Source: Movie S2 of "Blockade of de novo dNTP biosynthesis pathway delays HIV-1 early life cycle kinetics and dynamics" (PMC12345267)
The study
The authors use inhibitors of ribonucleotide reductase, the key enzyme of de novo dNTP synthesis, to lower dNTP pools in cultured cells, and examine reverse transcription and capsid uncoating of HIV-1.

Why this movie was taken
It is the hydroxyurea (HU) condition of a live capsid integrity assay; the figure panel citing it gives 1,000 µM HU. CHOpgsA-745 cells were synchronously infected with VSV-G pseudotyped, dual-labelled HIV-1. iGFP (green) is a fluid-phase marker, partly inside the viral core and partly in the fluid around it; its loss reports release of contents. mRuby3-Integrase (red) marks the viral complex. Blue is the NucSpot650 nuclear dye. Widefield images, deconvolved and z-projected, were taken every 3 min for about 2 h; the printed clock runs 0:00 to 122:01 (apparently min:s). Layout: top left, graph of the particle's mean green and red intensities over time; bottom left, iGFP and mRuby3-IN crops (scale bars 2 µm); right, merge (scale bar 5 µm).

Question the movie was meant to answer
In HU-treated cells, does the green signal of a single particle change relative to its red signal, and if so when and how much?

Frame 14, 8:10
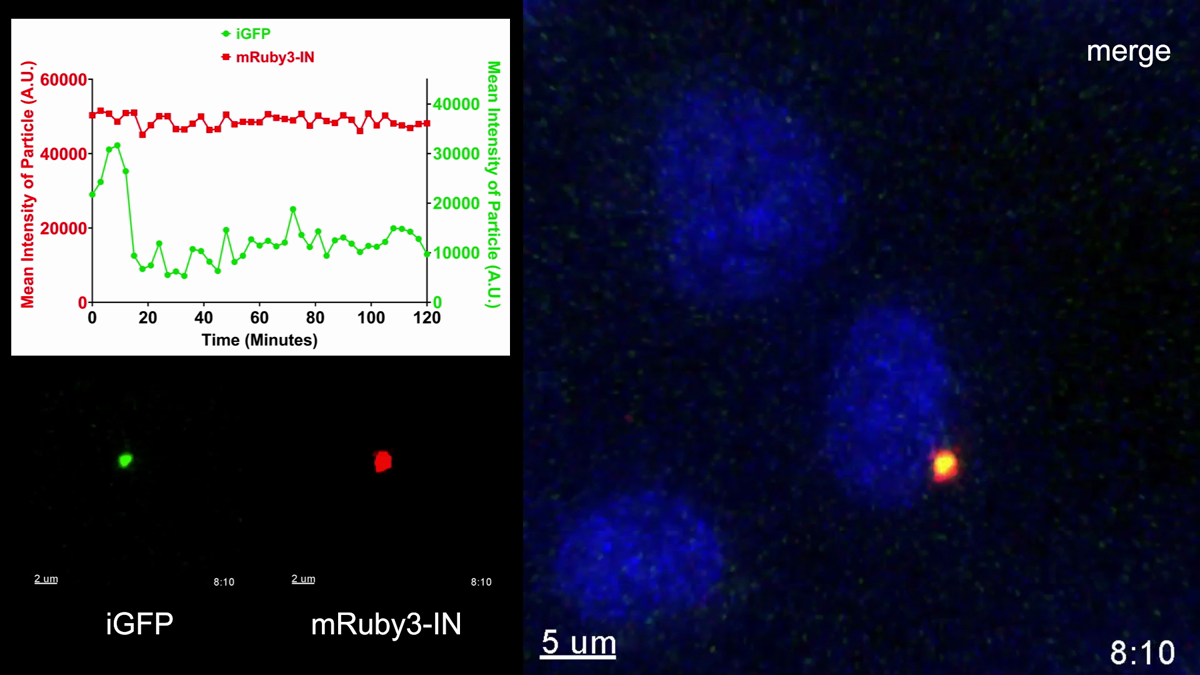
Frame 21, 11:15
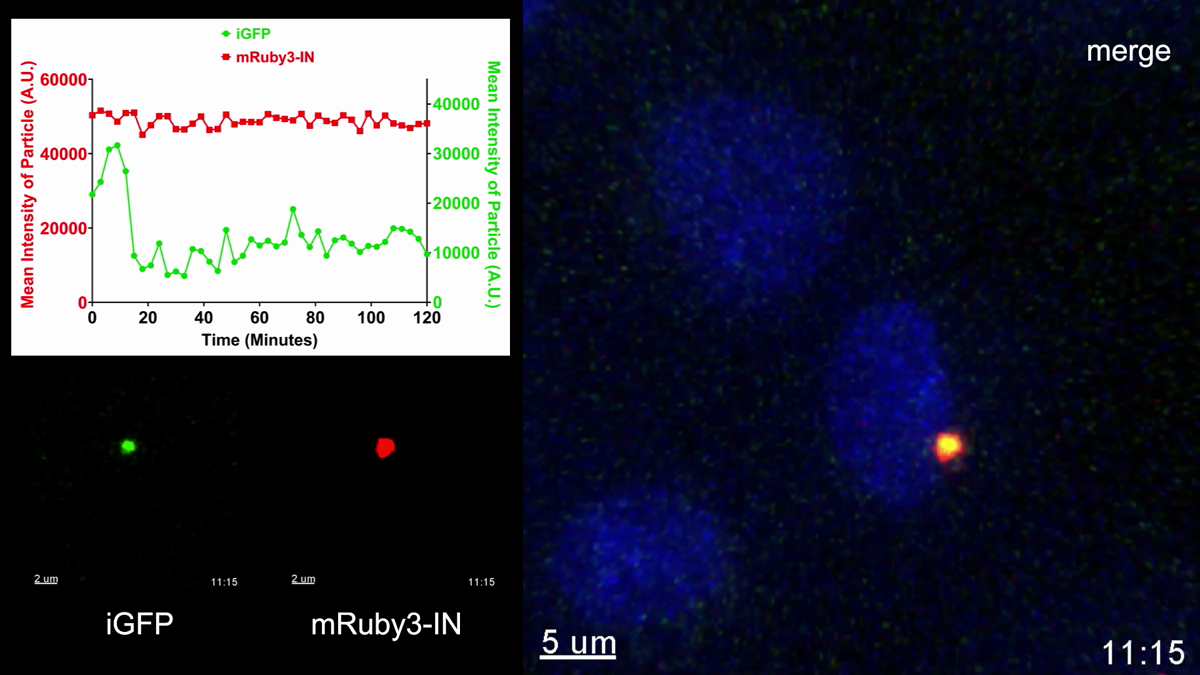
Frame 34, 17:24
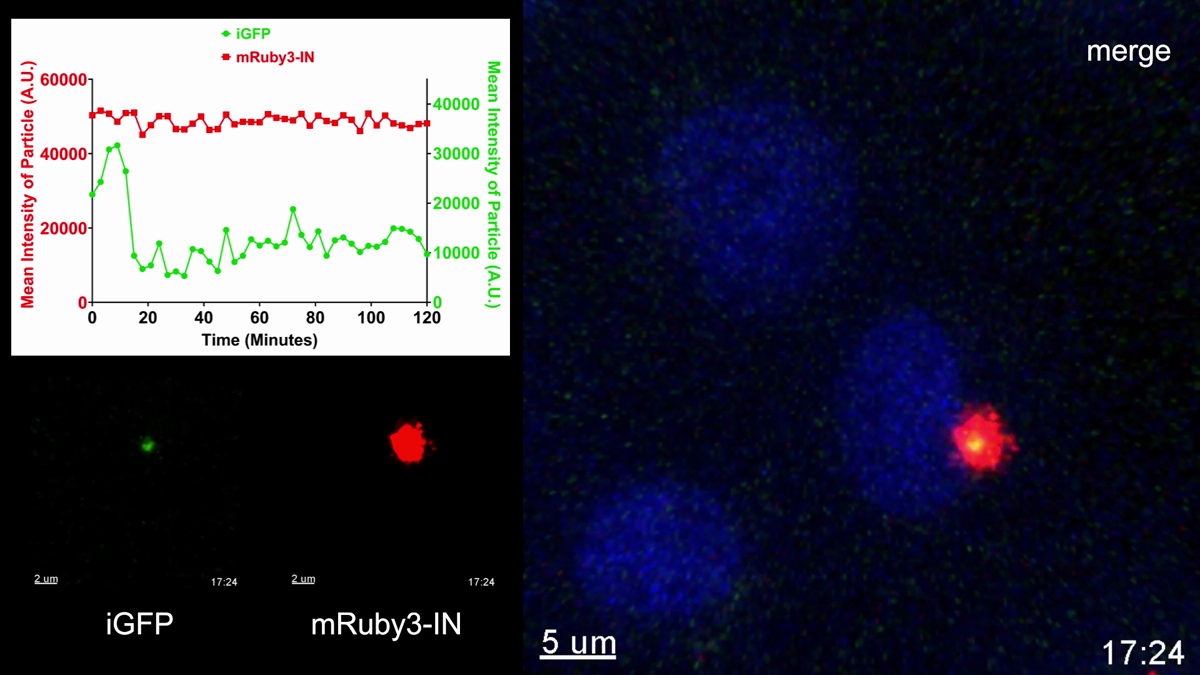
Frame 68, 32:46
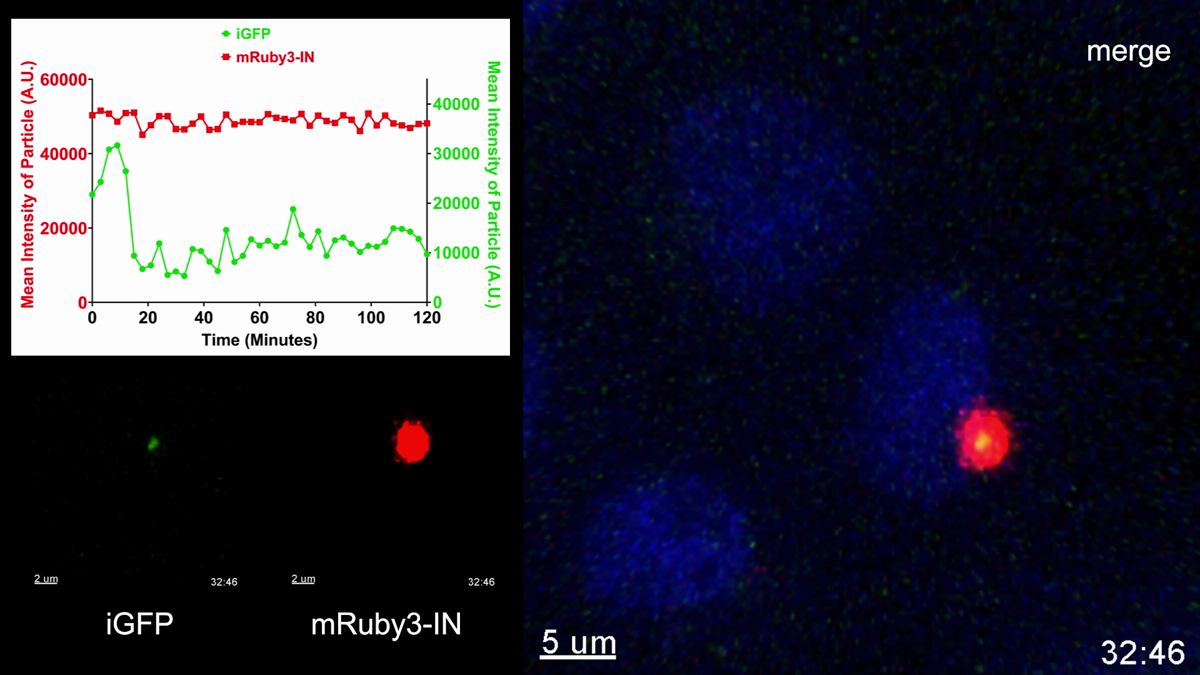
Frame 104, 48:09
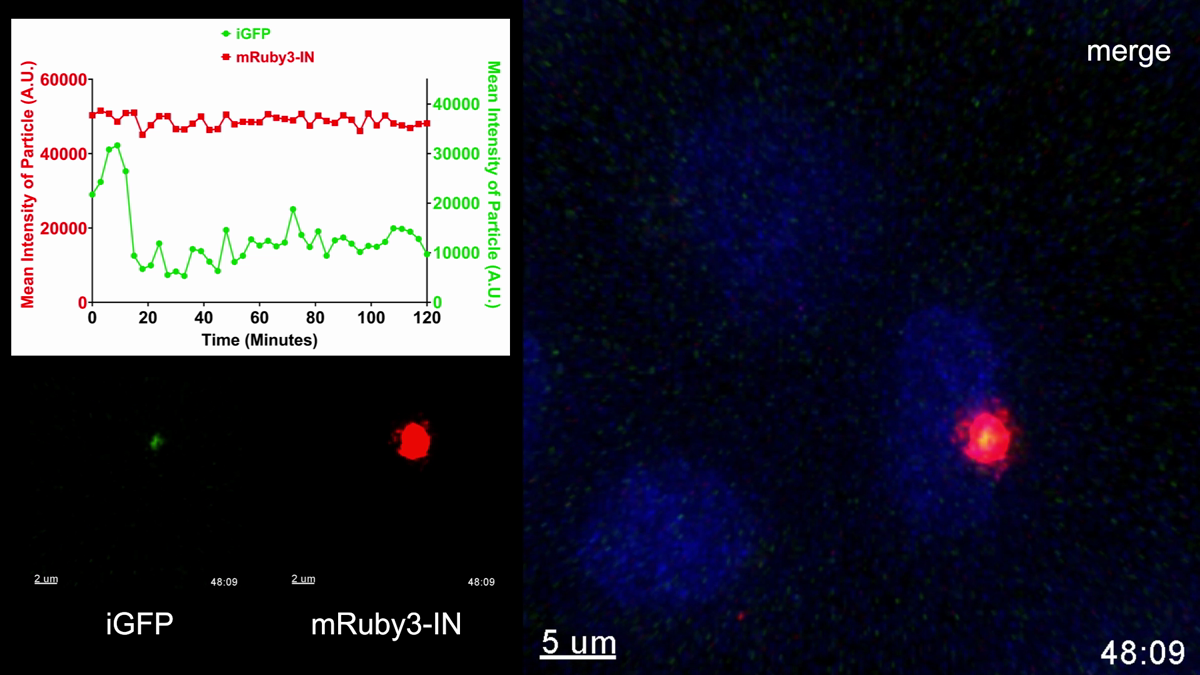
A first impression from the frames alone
Changing complex size could produce much of the plotted iGFP drop and its later recovery. Frames: the graph falls from about 32,000 to 9,500 by 15 min, whereas the iGFP focus dims by only about 40% by 14:19. Later the plotted iGFP roughly doubles from its minimum while the focus stays nearly level. Inference: if iGFP is averaged over the mRuby3-IN area, widening from 1.9 to 3.2 µm enlarges that area about 2.8-fold, enough to account for most of the first plotted fall. Shrinking from about 4 to 3 µm would raise the mean about 1.8-fold, close to the apparent recovery. The biological loss would then be smaller and slower than plotted, and no refilling or pH recovery is needed. Flat mean mRuby3-IN would not reveal this, especially if the mask is thresholded or saturated.

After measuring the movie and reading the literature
Plotted green recovery is probably a measurement effect
In the one virus particle of this film the green signal really falls by about 70%, but the later rise on the graph is not seen in the pictures and may come from averaging green over a red spot that swells and then shrinks.

What cannot be settled comes first. The paper does not define the region over which iGFP was averaged, the movie is contrast-stretched and red is saturated, and everything concerns one particle in one movie. No estimator I tried reproduces the graph's point-to-point spikes. The cause of the mismatch below is therefore inferred.

After fusion an HIV-1 particle should lose the GFP outside its core and keep the part inside. The graph of Movie S2 shows a steep fall, then a slow rise. The first reader proposed that both follow from averaging green over a red object of changing size.

The displayed red object does change: 2.0 µm before the drop, 3.3 µm at 14:19, 4.2 µm near 30 min, 3.1 µm at the end. It is unusual: spots above 1.5 µm make up 50 of 56 spot-frames here, 0 of 149 in S1, 0 of 250 in S3 and 8 of 134 in S4. The other movies therefore give no test.

The fall is mostly real. Summed green drops to 0.57 at 14:19 and about 0.31 by 30 min; correcting for clipped pre-drop pixels gives 0.28. The plot falls to 0.24 early and 0.41 late. A red-mask mean would fall to 0.07. With images and points matched one to one it would also drop too early: red is already 2.7 times larger while the graph reads 0.85. A one-image shift, which the printed clock permits, removes the timing objection but not the depth objection.

The later rise is different. The plot rises 1.67-fold (block-bootstrap 1.33-1.96), summed green 1.06 and small discs around either focus 0.98-1.08. Across 12 window choices the sum never exceeds 1.06. Red-mask means rise 1.4-1.8 fold depending on threshold and leakage handling. Refilling or pH recovery is thus not needed, and a shrinking averaging region is one workable account. Support is weak: time alone correlates with the plot at 0.65, and the detrended correlation with 1/area is 0.36. Plotted green and red also co-vary after the drop (r=0.45), which suits shared measurement noise.

Fig 5a shows the enlarged spot and Fig 5b repeats the graph, with no comment found on area. The nearest caution in print is an uncoating macro that notes unequal channel areas (PMC8402712).

The paper's qualitative point for this particle stands: a green focus persists to 122 min. Only the later rise, and perhaps the suddenness of the fall, should not be read as biology. Raw summed intensities and the mask definition would decide.

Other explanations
1. First fall mainly real iGFP loss. For: summed iGFP falls about 3x and the clip-aware integral 3.4-3.6x, against 4x (early) and 2.4x (late) in the plot. Against: the loss in the pictures is spread over about 20 min while the plot falls in one or two steps. About 0.85.

2. First fall mainly red-mask dilution (the reader's claim). For: red area triples, and shifting by one image, which the clock allows, aligns the drop. Against: with one-to-one matching, area is 2.7x at index 4 while the plot is 0.85 and a mask mean would be 0.23; the mask predicts too deep a fall at all six thresholds. About 0.12.

3. Small region that moved or widened at the drop. For: plot indices 0-4 resemble a 0.4-0.6 µm green-centred disc. Against: small discs centred on either focus show no later rise (0.98-1.08). About 0.15.

4. Shared measurement noise, background drift, or measurement from other image data. For: plotted green and red co-vary after the drop (r=0.45, p=0.006, uncorrected for autocorrelation), and some intensity changes are not visible in the movie. About 0.25.

5. Real refilling or pH recovery of iGFP: summed iGFP does not rise appreciably in any window or gamma; green peak rises 1.20. About 0.05.

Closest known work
Nearest opened: PMC8402712 (passages), an ImageJ macro for HIV-1 uncoating. It notes that an ROI set by one fluorophore misses signal when the other covers a different area, and uses maximum intensity to lessen this. Same class of problem; fixed cells, opposite geometry, no time-varying mask.

PMC3739801 (passages): single HIV tracking by thresholding a core marker and plotting mean content intensity, with intraviral pH. Same type of measure; no swelling mask.

PMC10832047 (passages): multistep uncoating with a content marker; related biology only.

PMC12345267 (source; passages and figures): same data, no discussion of area.

The original assay paper (source reference 8) was not found in 2 targeted searches. What remains as new is only a caution about one plotted trace.

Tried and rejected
Lag scan -3 to +3: mask mean vs plot r=0.83 at both 0 and -1, so alignment stays ambiguous; the pre-drop rise favours 0, the drop favours -1. Implied area (sum/plot) vs measured area: r=0.38 and 0.37 over all points, 0.64-0.66 after index 8, discounted for shared trends. Summed iGFP vs plot detrended: r=-0.02. The first mask measurement lacked crop registration (about 14 px) and was replaced by shifted-mask and merge measurements. The ordinary bootstrap of a check ignored autocorrelation and was replaced by a block bootstrap, though the early window has only 7 points. Defocus of green: the focus does not widen. Script failure in a check.

